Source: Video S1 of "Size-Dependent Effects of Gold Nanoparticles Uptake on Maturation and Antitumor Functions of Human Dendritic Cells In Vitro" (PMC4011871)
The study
The authors grow human dendritic cells from blood monocytes of healthy donors and test in culture how gold nanoparticles of two sizes (10 nm and 50 nm) affect their uptake, maturation, calcium signalling and ability to activate T cells.

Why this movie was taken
It is the baseline calcium recording of immature dendritic cells, imaged immediately after dye loading; the caption mentions no nanoparticles or LPS. Cells sit on poly-L-lysine-coated cover-slips in Krebs-Ringer buffer and are loaded with the calcium indicator Fluo-3 (brighter when calcium rises). One panel, shown in pseudocolour; the colour bar at left runs from black/blue (low signal) through red and yellow to white (high). Leica TCS SP5 confocal, water immersion objective. Methods state 2 Hz per channel for 5 min; the printed clock runs from 0 to about 304 s over about 290 movie frames, so roughly 1 s per frame. Scale bar 25 µm.

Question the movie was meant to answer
What does the calcium signal in individual unstimulated immature dendritic cells do over about five minutes, and does it differ between cells?

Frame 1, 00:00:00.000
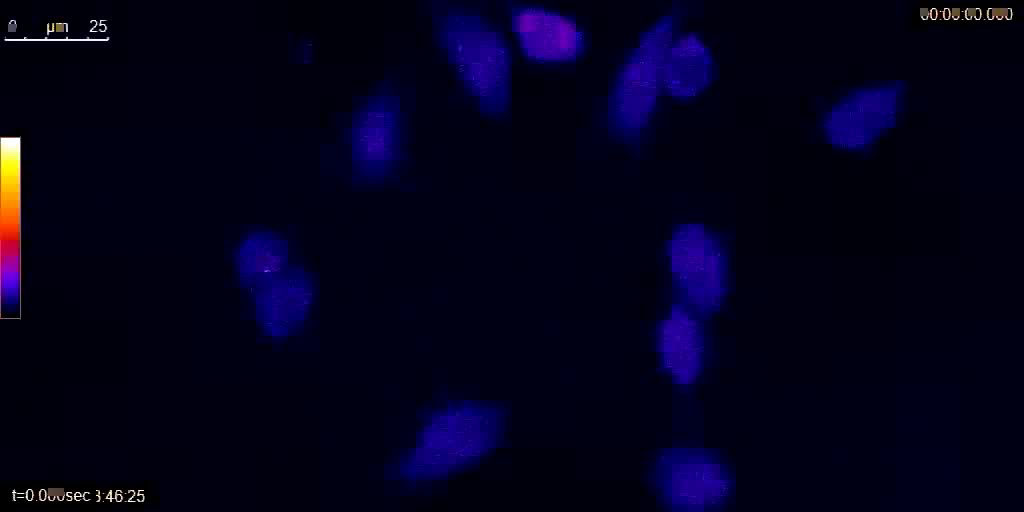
These are immature dendritic cells, which human monocytes become in culture (typically with GM-CSF and IL-4). They are sentinels that sample their surroundings and, on sensing danger, mature and activate T cells. A resting cell keeps cytosolic calcium near 100 nM, thousands of times below the roughly millimolar level usual outside, by pumping it out across the plasma membrane and into the endoplasmic reticulum. In other work on these cells, IP3 or ryanodine receptors release the stored calcium, and store emptying opens STIM/Orai channels that let more in. Such signals feed into migration, endocytosis and maturation. Fluo-3 reports free calcium, and with no stimulus mentioned, the recording asks whether the cells hold steady or fire on their own.

At time zero nearly all of the dozen or so cells sit low on the scale, consistent with resting calcium. One compact cell is clearly brighter than the rest; it may have raised calcium, but Fluo-3 is not ratiometric, so heavier dye loading or a thicker cell could look the same. Only change over time can separate these. Some cells are rounded and others elongated, several of them touching, as expected for cells recently settled on poly-L-lysine. A single frame cannot show whether any cell is oscillating.

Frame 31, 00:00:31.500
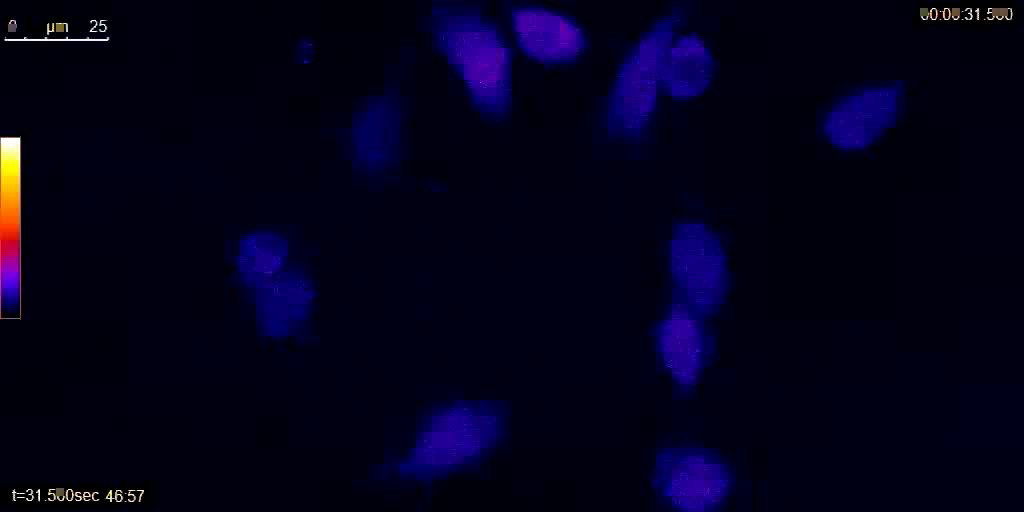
The dendritic cells are already regulating calcium individually, with no stimulus mentioned. The elongated cell just above the touching pair loses Fluo-3 signal gradually, mostly within the first 15-20 seconds, then falls more slowly. This looks like the tail of a calcium rise that began before recording, with SERCA pumps probably returning calcium to the ER and plasma-membrane pumps exporting it. Bleaching alone would dim its neighbours similarly, and many hold steady; a focus shift in this blurred cell remains possible.

The elongated cell beside the brightest one goes the other way: after a small, passing rise peaking around 15 seconds, its body brightens more clearly in the last five seconds. That may be the start of a transient, from store release or entry, but it is still low on the scale. The brightest cell also rises slightly around 14 seconds, then settles below its starting level by about 25. It stays the brightest, so heavier dye loading or sustained calcium could explain its baseline, but its signal is not fixed. The timing of the two neighbouring small rises may be coincidence; otherwise the cells change separately, suggesting no field-wide trigger so far.

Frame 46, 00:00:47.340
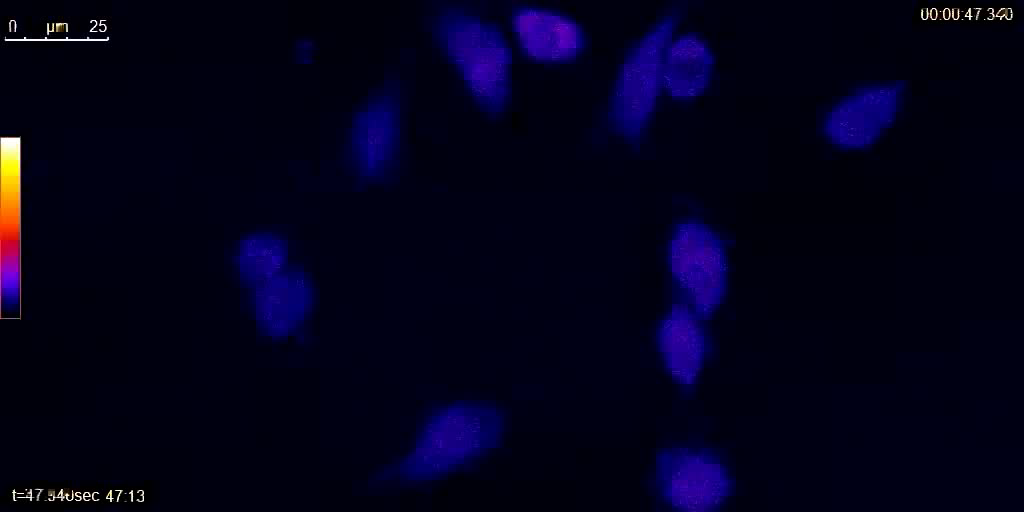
One dendritic cell now fires a discrete calcium transient with no stimulus mentioned. The upper cell of the vertical touching pair stays dim until about 35 seconds, brightens within about five seconds to a peak around 40, and has lost most of that gain by 47, ending slightly above its starting level. A fast rise and slower fall fit a burst of store release, probably through IP3 receptors amplified by calcium itself, then clearance by SERCA and plasma-membrane pumps. At peak the whole cell body is bright, so the rise is global; image compression hides where it began.

The cell touching it below does not follow, so this rise did not visibly spread by contact or a shared released signal. The elongated cell beside the brightest one peaks near 33 seconds and fades by about 43, a weaker transient of its own. From about 41 seconds the elongated cell above the left-hand pair brightens steadily, beginning a slower rise. The brightest cell holds its lower baseline, so the activity is unsynchronised.

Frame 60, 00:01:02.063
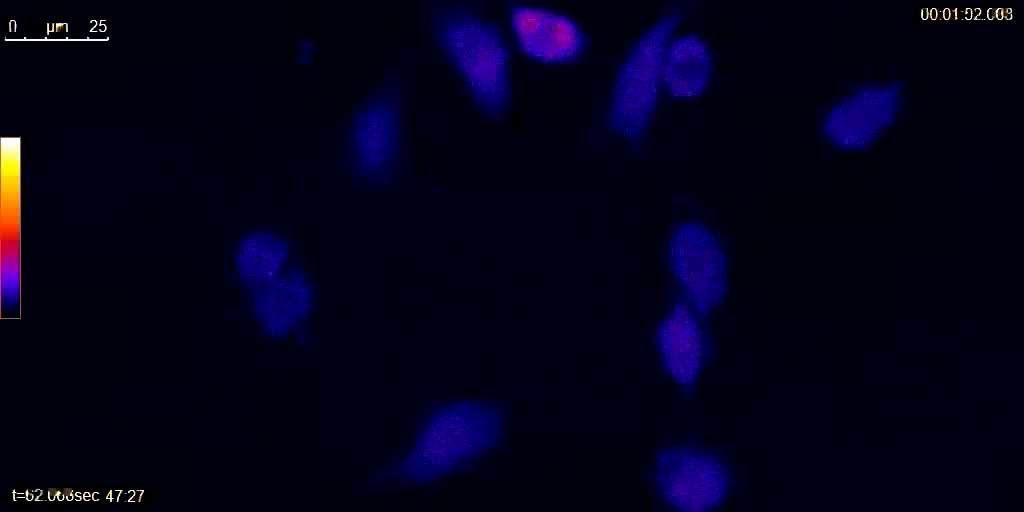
The brightest dendritic cell is now raising its calcium further. It changes little until about 56 seconds, then its Fluo-3 signal climbs by 59 and is higher again at 62, with no peak yet seen. Heavier dye loading may still explain its high starting level, but not this increase, and its neighbours show no matching rise, which argues against a field-wide imaging drift. Store release is a likely source, perhaps with Orai entry, though the movie cannot separate them. The signal is strongest toward two sides of the cell, but that pattern was there before the rise and the dimmer centre brightens too. This fits a cell-wide rise over uneven dye or a nucleus better than local calcium.

Meanwhile the upper cell of the vertical pair finishes its transient, settling near its starting level by about 52 seconds. Its whole event thus took just under 20 seconds, showing that its pumps cleared the load effectively. The elongated cell above the left-hand pair reaches its own plateau near 50 seconds and is still raised at 62, a longer and weaker event. Activity remains cell-autonomous so far.

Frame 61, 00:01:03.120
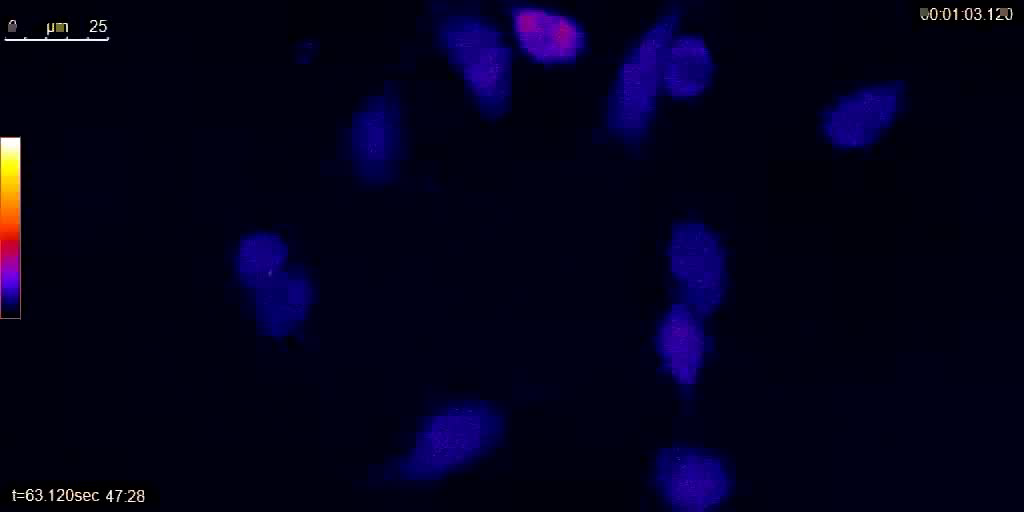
The dendritic cells hold their calcium essentially steady over this single second. The brightest cell keeps the raised Fluo-3 signal it reached by 62 seconds, still strongest toward the same two sides, with no clear further climb or fall. Fluo-3 releases calcium within milliseconds, so a sharp drop would show; release or entry is probably still roughly balancing removal by SERCA and the plasma-membrane pumps. One second is too short to tell a peak from a pause in the rise.

The upper cell of the vertical pair stays low after its transient, with no second firing, and its partner below remains slightly brighter than it without a clear change. Small differences in texture elsewhere, including the less distinct dim centre of the small round cell, are within compression flicker and give no evidence of calcium moving inside those cells.

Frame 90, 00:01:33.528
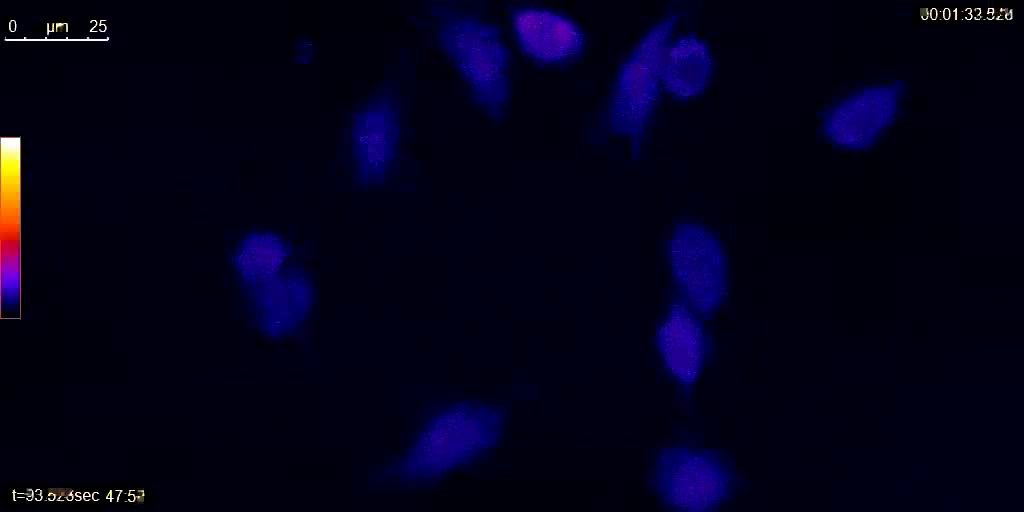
Spontaneous calcium transients now appear in several more dendritic cells, one after another. The elongated cell beside the small round one begins to brighten around 63-65 seconds, peaks near 74, has lost most of that gain by 83 and is near its starting level by 93. As it recovers, the upper cell of the left-hand touching pair rises from about 77 seconds, peaks near 85 and has partly faded by 93. Neither touching neighbour shows a clear matching rise, further evidence against obvious spread by contact. Both events are modest on the scale and would fit brief store release followed by pump clearance.

The elongated cell above the left pair fires briefly, peaking near 71 seconds on top of its earlier plateau, falls back by about 79, and climbs sharply again from about 90. It is therefore a repeat firer, with little time between events.

The brightest cell's rise has proved transient: its Fluo-3 signal plateaus around 63-70 seconds and returns to its earlier baseline by about 89, so pumps cleared the load in roughly 20 seconds. It remains the brightest cell, so high dye loading or an elevated baseline is still possible.

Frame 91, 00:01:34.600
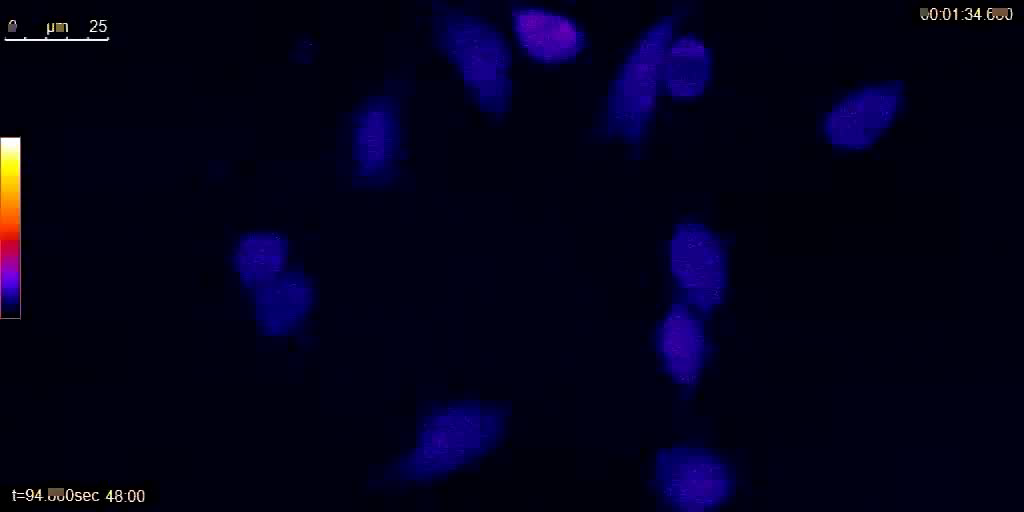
Over this single second most dendritic cells stay close to their resting Fluo-3 level. The upper cell of the left-hand touching pair looks slightly dimmer, in keeping with the end of its transient as pumps clear the remaining calcium, while its partner stays low.

The upper cell of the vertical pair brightens across its body, by more than any other cell, with no change in the cell touching it below. This is probably the first second of another rise, about 55 seconds after its earlier peak. Blocky compression alters the texture of many cells in this frame, so one step alone cannot settle it. The elongated cell above the left pair keeps the raised signal it gained over the previous few seconds and may still be climbing slightly, which supports a new calcium rise there. The brightest cell remains the brightest and close to its baseline.

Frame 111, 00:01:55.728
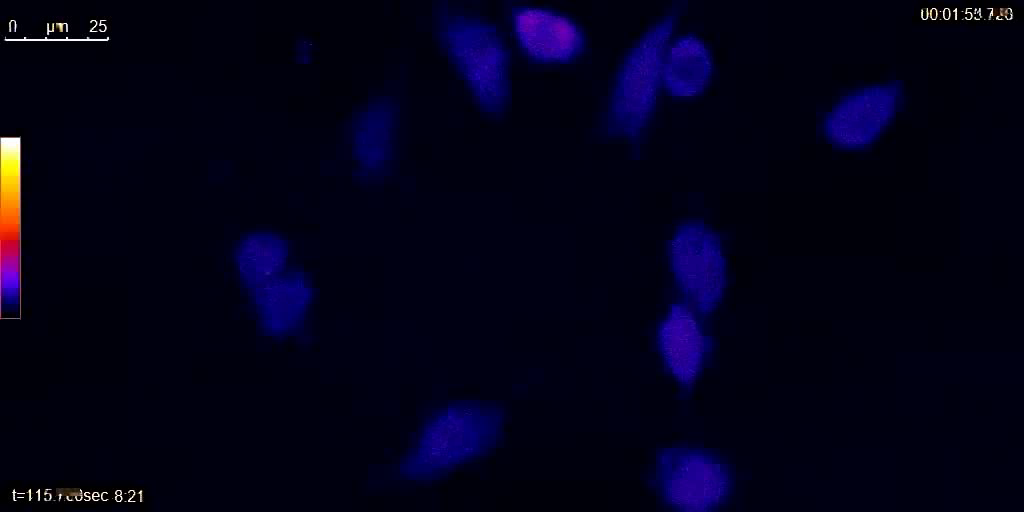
The upper dendritic cell of the vertical pair fires a second calcium transient, so the slight brightening at 94 seconds was its start. Fluo-3 signal rises across the whole cell by 98 seconds, is highest around 101-104, falls through 105-111 and is back near its starting level by about 115. The peak comes about a minute after the first, but is lower and broader. That suggests slow oscillation, though two events cannot establish a regular period. IP3 receptors probably release the store again after SERCA refills it and the receptors recover from inactivation, with some calcium entry perhaps replacing what is pumped out.

The partner below again shows no matching rise, so even close contact does not visibly couple them. The elongated cell above the left pair holds its own rise until about 98 seconds, then clears it by about 112. It does not narrow as it brightens, so calcium explains the change better than focus. The brightest cell stays near its baseline, and most others remain near rest.

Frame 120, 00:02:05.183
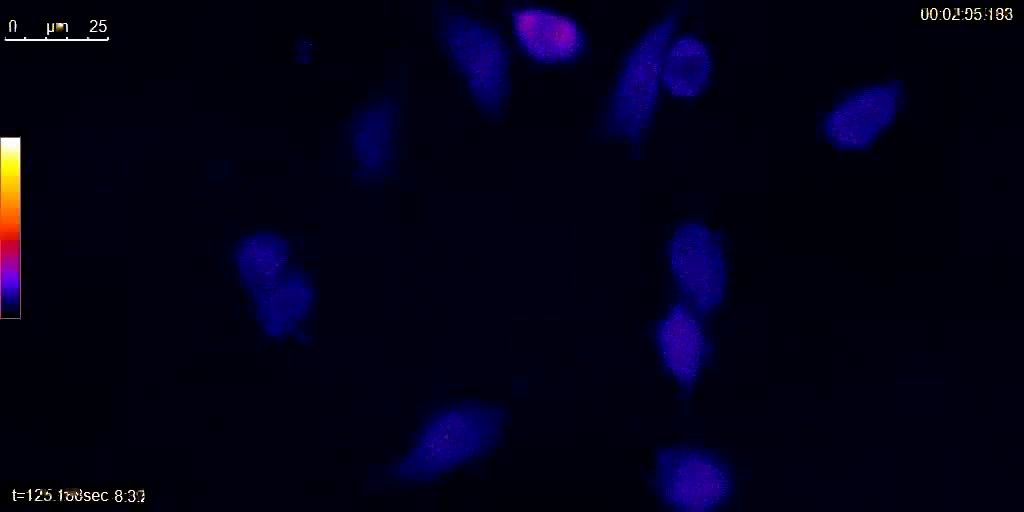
The brightest dendritic cell begins a second calcium rise. It stays near its baseline until about 121 seconds, then its Fluo-3 signal climbs over the last few seconds and is clearly raised by 125, about a minute after its first rise began. Its neighbours do not brighten with it, so the change belongs to this cell; renewed store release, perhaps with calcium entry, would fit.

The other cells are quiet. The upper cell of the vertical pair stays low after its second event, dimming slightly further, so its pumps have cleared the load and it is in the silent phase between firings. After its first event this phase lasted about 40 seconds; the store is probably refilling through SERCA while IP3 receptors recover. Its partner remains slightly brighter and steady. The elongated cell beside the brightest one loses a little signal gradually, which could be slow calcium removal, though slight defocus or bleaching could do the same. The elongated cell above the left pair is back at a low level.

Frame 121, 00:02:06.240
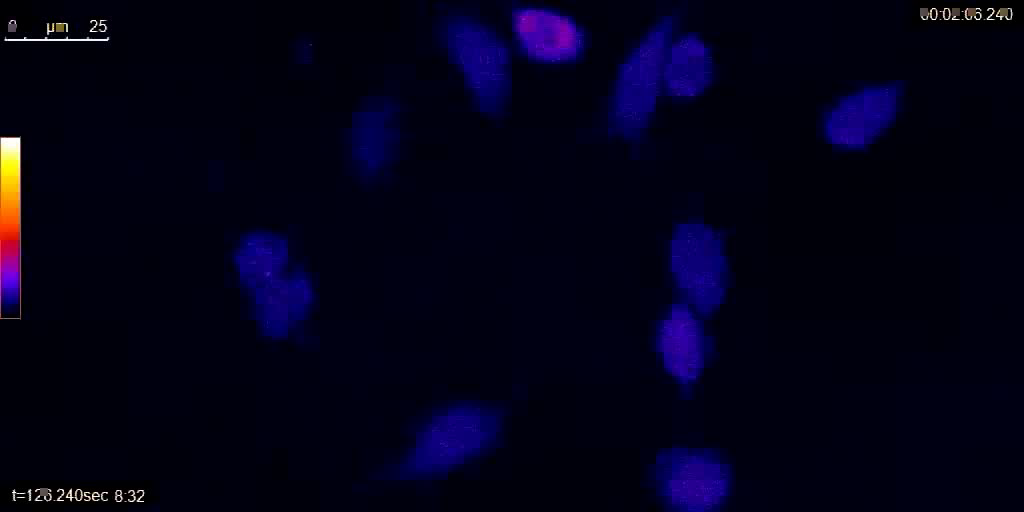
The brightest dendritic cell stays raised over this second and looks a little brighter, in keeping with the climb that began around 121 seconds. Part of this one-second step may be compression, which blurs texture in many cells in this frame, but the gain over the previous few seconds is larger than any such flicker. Release or entry therefore probably still exceeds pump removal.

The upper cell of the vertical pair remains low and evenly dim, about 24 seconds after its second peak, so its pumps are still holding calcium near its resting level. Its partner below stays slightly brighter without a clear change, and the left-hand pair shows no repeat firing. The small round cell's dim centre, probably its nucleus or a dye-poor region, fades from view, but compression makes this poor evidence of calcium entering that region.

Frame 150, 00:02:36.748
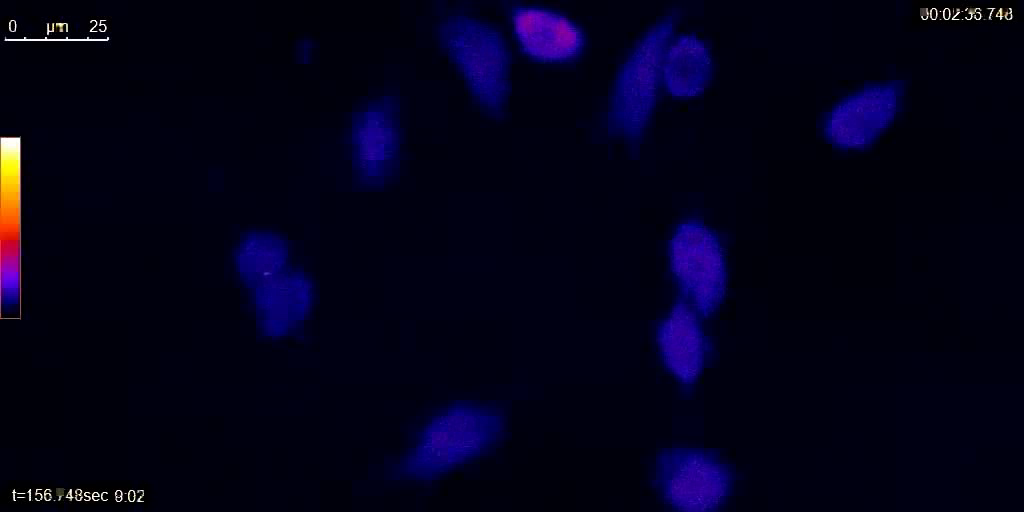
The upper dendritic cell of the vertical pair fires a third calcium transient, strengthening the case for slow oscillation. It creeps up until about 141 seconds, brightens across its body, peaks near 150 and has lost much of that gain by 157. The intervals between its peaks are about 62 and then 47 seconds, so it fires repeatedly but not like a strict clock. Such variability would fit IP3-receptor release, where chance channel openings trigger each burst once the store and receptors have recovered. Its touching partner again does not follow.

The brightest cell completes its second rise, levelling off around 137-140 seconds about as high as in its first, then declining only slowly; it is still raised at 157. The elongated cell beside it fires a smaller event, rising by 131 seconds, peaking near 136 and recovering by about 147. The two overlap, but the brightest cell began earlier and lasts longer, so coupling is not shown.

The elongated cell above the left pair jumps within about four seconds to a bright level at 157, another discrete rise. The cell lying apart near the round one starts a slow, slight brightening in the last ten seconds. Cells thus differ in whether, how often and how slowly they fire.

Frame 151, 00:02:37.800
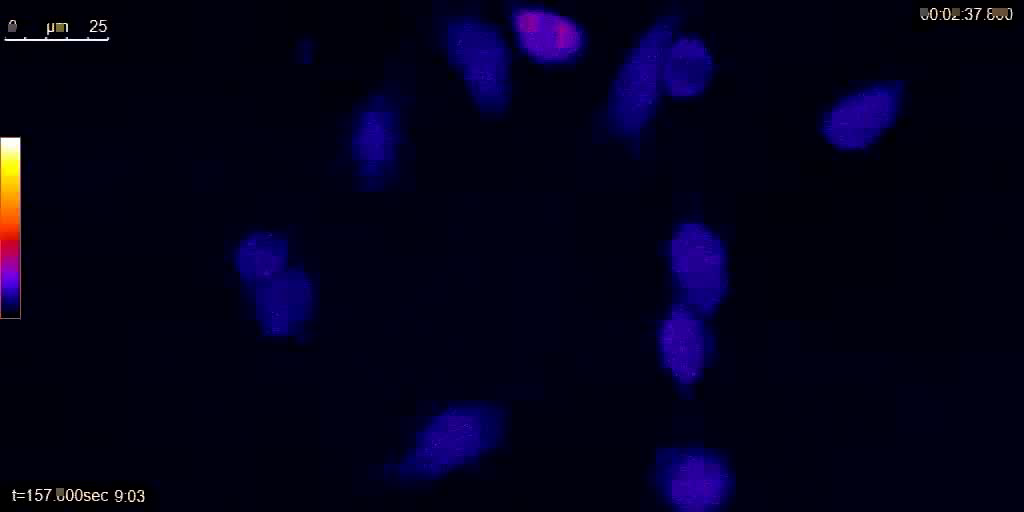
The upper dendritic cell of the vertical pair keeps clearing its third calcium load. Its Fluo-3 signal drops a little further across the whole body, about eight seconds after the peak, and is now slightly below that of its touching partner, which stays steady. SERCA and plasma-membrane pumps are probably removing the calcium, as after its earlier events. Part of this one-second step may be compression, which coarsens many cells in this frame.

The elongated cell above the left-hand pair holds the level it reached by 157 seconds and may be slightly dimmer. Its rise took only about four seconds and far exceeds one-second flicker, so this is a real transient, probably near its peak. The brightest cell stays raised and strongest toward two sides, without a further increase, so it still seems to be clearing its second rise slowly. The other cells show no clear new transient.

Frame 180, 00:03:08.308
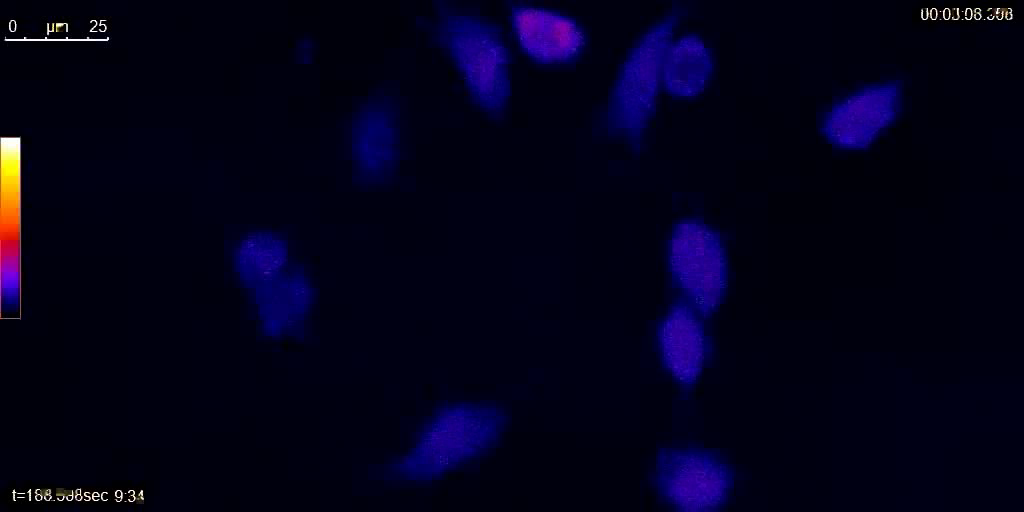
The upper dendritic cell of the vertical pair begins a fourth calcium rise. After finishing its third clearance it stays low from about 165 to 184 seconds, then creeps up and brightens across its body by 188, with no peak yet seen. This start comes about 45 seconds after the third, against roughly 59 and 47 seconds before. The cycle may be shortening, perhaps through faster store refilling or receptor recovery, but random variation would look the same. Its partner again shows no clear matching rise.

The elongated cell beside the brightest one also fires again. It rises by 178 seconds, peaks near 185 and is fading by 188, about 49 seconds after its last peak. The lone cell beyond the small round one brightens far more slowly, from about 150 seconds to a broad maximum near 184. Such a rise suggests gradual entry or release slightly outpacing the pumps.

The elongated cell above the left pair loses most of its brightening by 163-165 seconds, so its event lasted about ten seconds. The brightest cell declines slowly and by 188 is only modestly above its earlier baseline.

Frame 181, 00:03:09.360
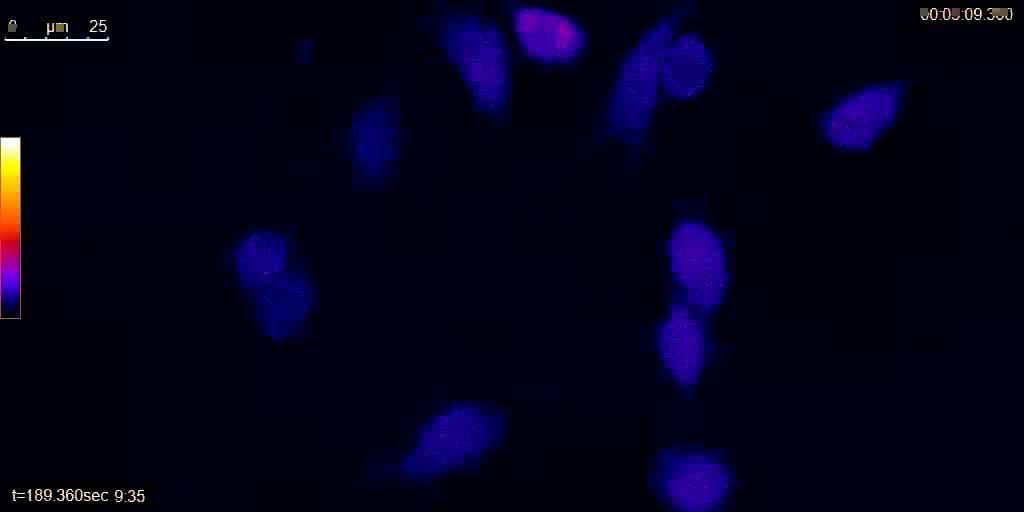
The upper dendritic cell of the vertical pair continues its fourth calcium rise over this second. Its Fluo-3 signal brightens across the whole body by more than in any other cell, so calcium entering the cytosol, probably from the store, still seems to outpace pump removal. Compression coarsens many cells in this frame and may contribute. One second cannot show whether the peak is close. Its partner below shows no clear step of its own.

The elongated cell beside the brightest one shows no clear change and is past its peak near 185 seconds, though the texture change in this frame makes any one-second step weak evidence. The brightest cell is not brighter overall, and no other cell starts a clear transient.

